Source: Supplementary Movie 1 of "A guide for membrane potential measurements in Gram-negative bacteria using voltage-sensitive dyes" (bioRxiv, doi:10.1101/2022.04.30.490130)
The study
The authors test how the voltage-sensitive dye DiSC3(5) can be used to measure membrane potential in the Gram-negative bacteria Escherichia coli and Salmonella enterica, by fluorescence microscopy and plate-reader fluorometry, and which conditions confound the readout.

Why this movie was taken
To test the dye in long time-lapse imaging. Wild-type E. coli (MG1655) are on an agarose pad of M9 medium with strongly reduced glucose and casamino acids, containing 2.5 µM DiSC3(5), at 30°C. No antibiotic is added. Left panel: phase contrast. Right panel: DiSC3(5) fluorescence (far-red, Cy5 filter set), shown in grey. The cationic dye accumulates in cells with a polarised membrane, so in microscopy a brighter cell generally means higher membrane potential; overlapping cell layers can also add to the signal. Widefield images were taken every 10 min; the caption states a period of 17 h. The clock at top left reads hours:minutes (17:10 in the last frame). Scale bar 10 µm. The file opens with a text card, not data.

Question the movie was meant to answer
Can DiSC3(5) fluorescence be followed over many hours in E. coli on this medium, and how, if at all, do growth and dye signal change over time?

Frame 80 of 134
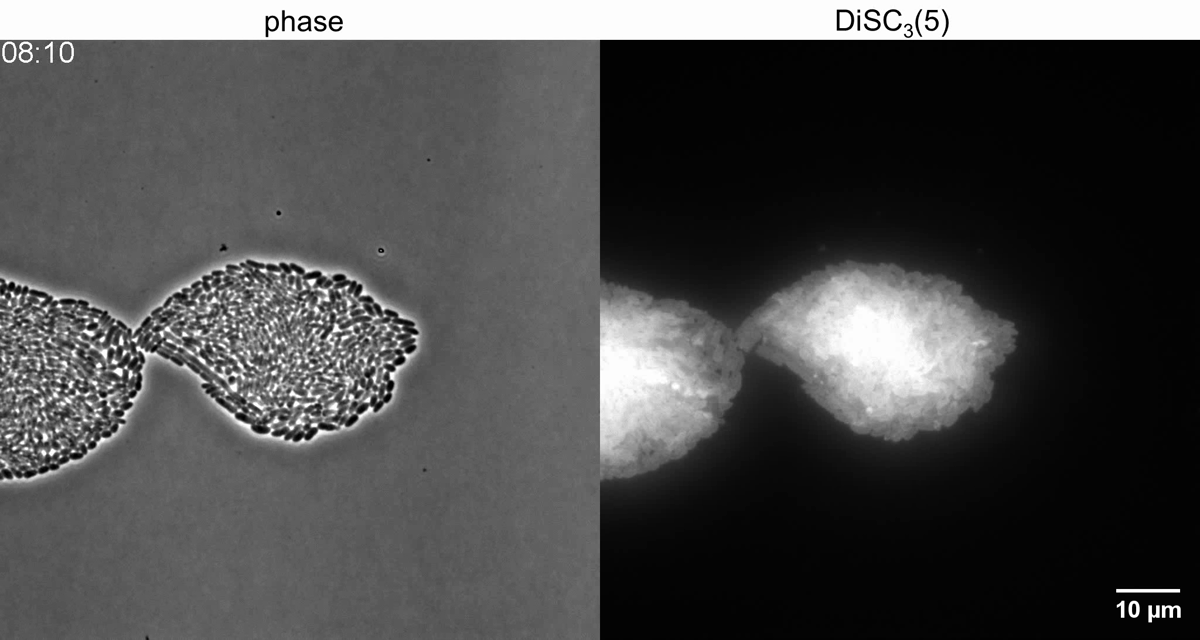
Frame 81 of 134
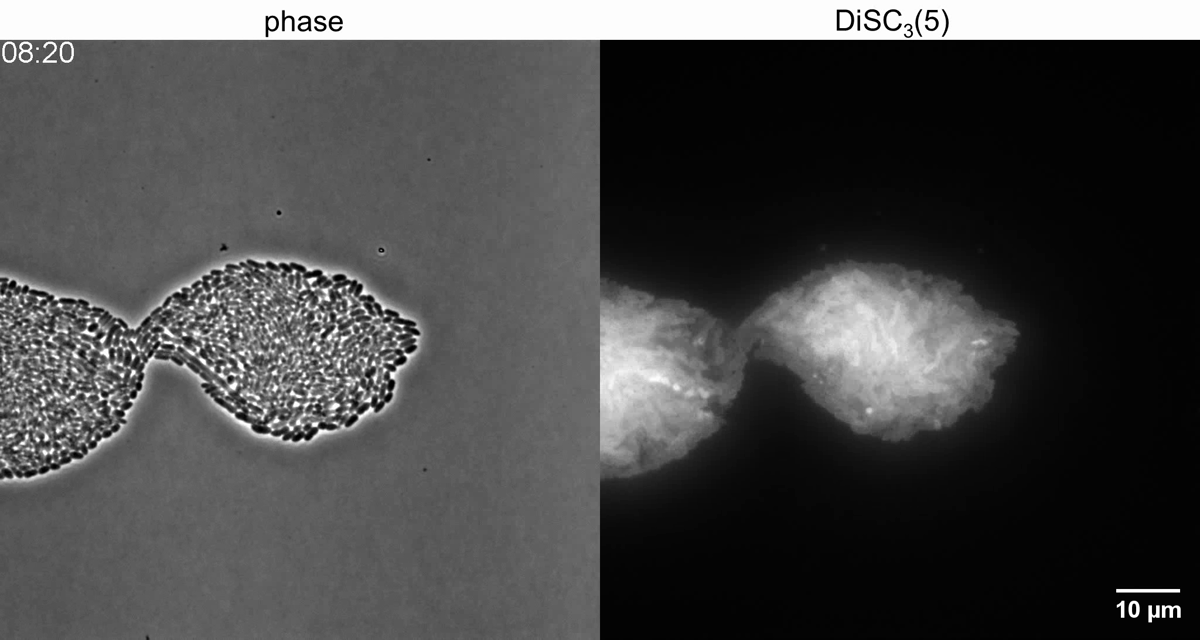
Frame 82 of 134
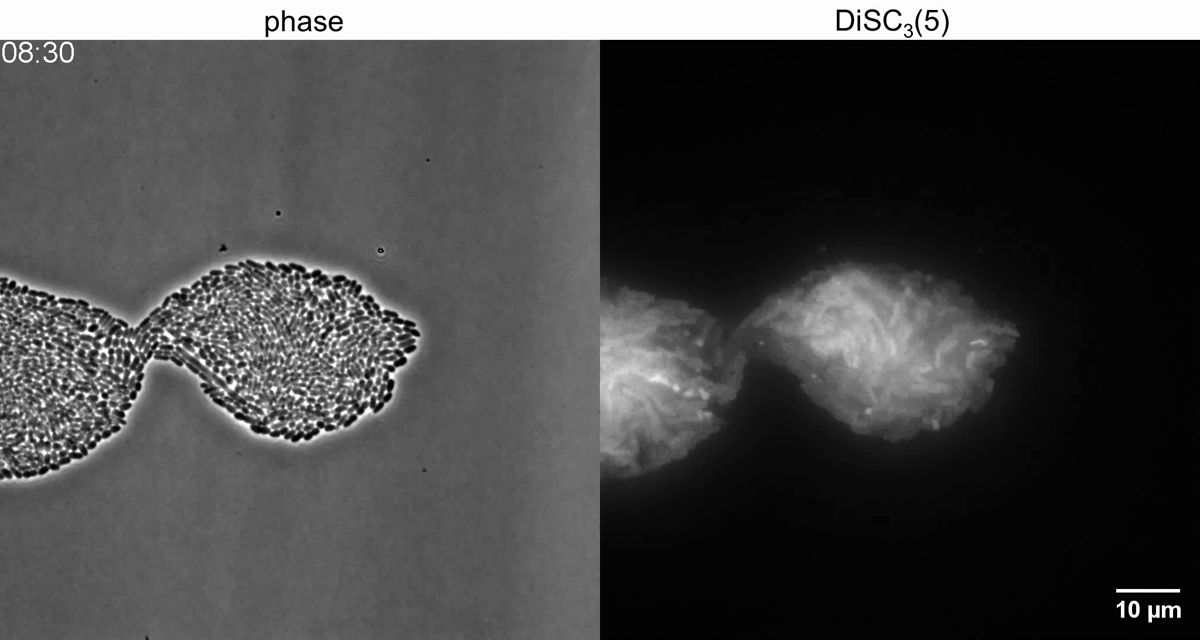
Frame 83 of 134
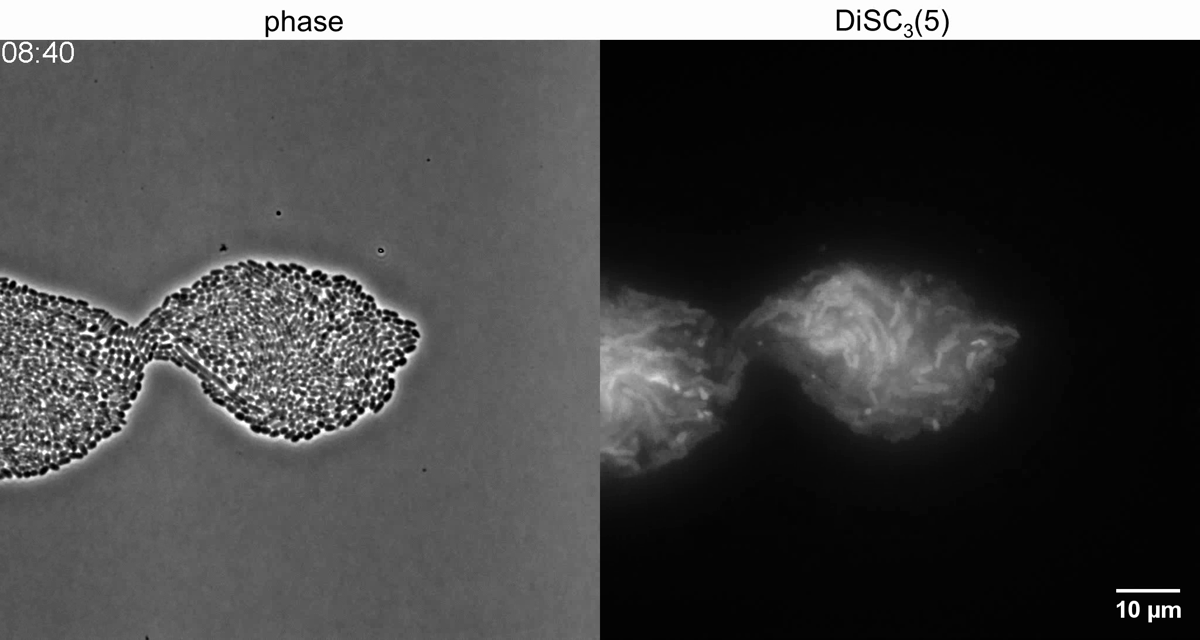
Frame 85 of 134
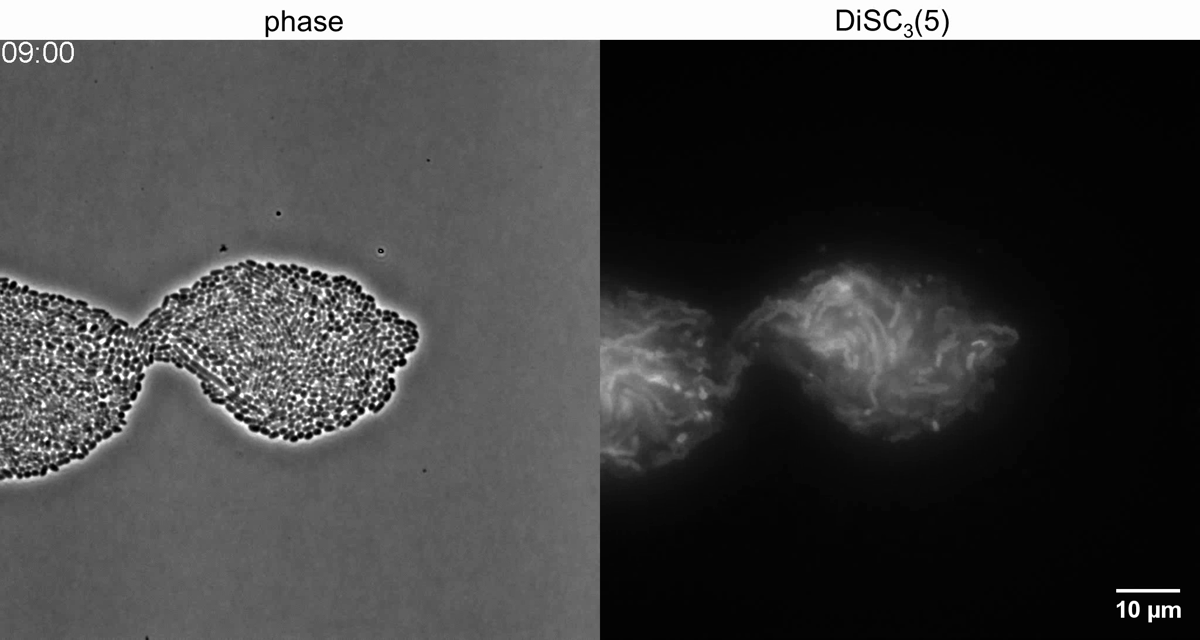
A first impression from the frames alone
Dye is lost in two separate drops with a slow interval between them. Seen: DiSC3(5) falls steeply from about 08:10 to 08:40, then slowly until about 10:00. It falls again until about 10:30 in both colonies, although outlines do not expand in the second step. The background predicts only reduced staining on entry to stationary phase. Inference: two sequential energy or permeability transitions. One possibility is loss of glucose/casamino acids followed by loss of a secondary substrate such as excreted acetate; oxygen depletion or an induced change in envelope or efflux is another. Compact spots hold their signal through the second drop, which argues against a lamp fault.

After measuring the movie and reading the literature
Starving bacterial colonies lose voltage dye in waves
In one film of two touching E. coli colonies that run out of food, a voltage-sensing dye fades sharply at about 08:20, slowly for an hour, then sharply again near 10:10, and the second fading is strongest in chain-like patches that had kept more dye; the cause was not tested.

This is one field with two touching colonies. No second movie, voltage reporter, metabolite or oxygen measurement exists, so the cause is untested.

The two drops are real. In both colonies background-subtracted dye signal falls 15-21 % per 10 min from 08:10 to 08:40, slows to 2-5 % at 09:10-09:50, and falls again at 9-16 % at 10:00-10:30, fastest in the interiors. The outline stops expanding by 08:20 and is unchanged at the second drop. Compact spots keep their local signal through it, while pad, phase background and position are steady, so lamp, focus and bleaching do not explain it.

The first reader read this as one population passing two transitions. The pixels suggest unequal cells. During the first drop a pattern of chain-like bright patches emerges in both colonies over about a quarter of their area, stays for about an hour and fades in the second drop. Patches chosen only from 08:50-09:00 were then followed: 90 of 126 lost over half of their excess between 09:50 and 10:30, and 88 of 120 had their steepest loss at 10:00-10:30, but only 77 of 126 met a strict two-step rule. In halo-corrected rim sectors a second step appears in 8 of 12 with retaining cells and 4 of 17 without. Non-retaining sectors also lose dye faster at 10:00-10:30 than later, so a weak second step in those cells is not excluded. Timing is similar in the two colonies, with a spread of about half an hour and no edge-to-centre order.

Cells also keep dividing into short forms: rim phase minima rise from 112 at 08:10 to 185 at 09:30 at constant area.

Loss of a preferred carbon source and later of a shared secondary one fits the timing. Bulk E. coli use acetate for three hours after glucose and then turn on stationary-phase genes, the nearest result I opened; subsets differing in an acetate-gene reporter have been suggested. Dye content also depends on the outer membrane, and efflux can create two energised states. These are not separated here.

The paper reports one strong reduction at growth arrest. Its Fig. 3 ends on a panel labelled 100 h that matches the movie at 10:00 by eye: the patches are printed, their later loss is not. What is left as new is the second wave and its concentration in retaining patches. Next: many fields, lineage tracking, added acetate, acs and tolC mutants, an independent voltage or ATP reporter.

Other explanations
1) Lamp, exposure, focus or bleaching: spots hold or rise while neighbours fall; pad and phase stable. Under 3 %.
2) Smooth single decay: excluded at colony level, since loss falls to 2-4 % and rises to 12-16 % per 10 min. Not excluded for non-retaining rim cells (ratio 1.6, CI 0.9-2.8).
3) Every cell makes two transitions, the second small in dim cells (nearest the first reader's reading): 4 of 17 non-retaining sectors step twice, and as a group they lose faster in step two than after it. For: these numbers. Against: 13 of 17 do not meet the rule. About 25 %. In the interior, haze from retaining patches can give dim regions an apparent second step (7.5-13.5 % per 10 min).
4) Efflux or outer-membrane change rather than voltage: outer-membrane state strongly alters staining; efflux gives two energised states under protonophores. About 25 % as cause.
5) Oxygen: arrest should lower demand, and no edge-to-centre order is found, but 10 min sampling could hide a fast front. About 10 %.
6) Second cell layer with other access to the pad: possible for interior patches; retaining chains also lie on rim and bridge cells. About 10 %.

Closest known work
Nearest: PMC3901295 (opened): glucose-acetate transition in bulk E. coli; acetate consumed for three hours after glucose exhaustion, stationary-phase genes triggered when it ends. Same: two-stage exhaustion. Differs: bioreactor, 37 °C, no voltage, no single cells. Left as new: two-wave voltage-dye loss with uneven, patchy retention in a colony.
Source preprint (opened): same movie, one reduction reported.
PMC3840653 (opened): some replicates show bimodal acs reporter in clonal MG1655. Differs: chemostat, no starvation course or voltage.
PMC8406135 (opened): all-or-none PMF response to protonophores, dependent on tolC. Same: two energised states in clonal E. coli. Differs: protonophore, not starvation.
PMC8440630 (opened): starved wild type keeps DiSC3(5)-reported potential at 24 h. Differs in direction from this movie.
Abstract only: PMC3640066 (subsets at glucose-lactose shift); PMC11928028 (biofilm membrane potential under light stress).

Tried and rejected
My earlier draft called step two 'near synchronous' using a search window limited to 09:50-11:10, which forces agreement; repeated with a wide window the spread is larger (10-90 % range 29-37 min). It also chose patches on the plateau; held-out choice at 08:50-09:00 gives 77 of 126 strict two-step, 49 of 126 not. 'No second step' in non-retaining rims is weakened: 4 of 17 sectors show one. Of the 17, only 3 are in the left colony.
Debris as a reference: detection picked image-edge pixels, unusable. Cell length of retaining cells: 3-14 per frame; 8 of 9 time points not significant, one (11:30) p 0.005, uncorrected; no conclusion. Kinship not traced; patch skeletons have median 15 px and merge up to 366 px at 6.4 px per µm. Spatial front: none found.

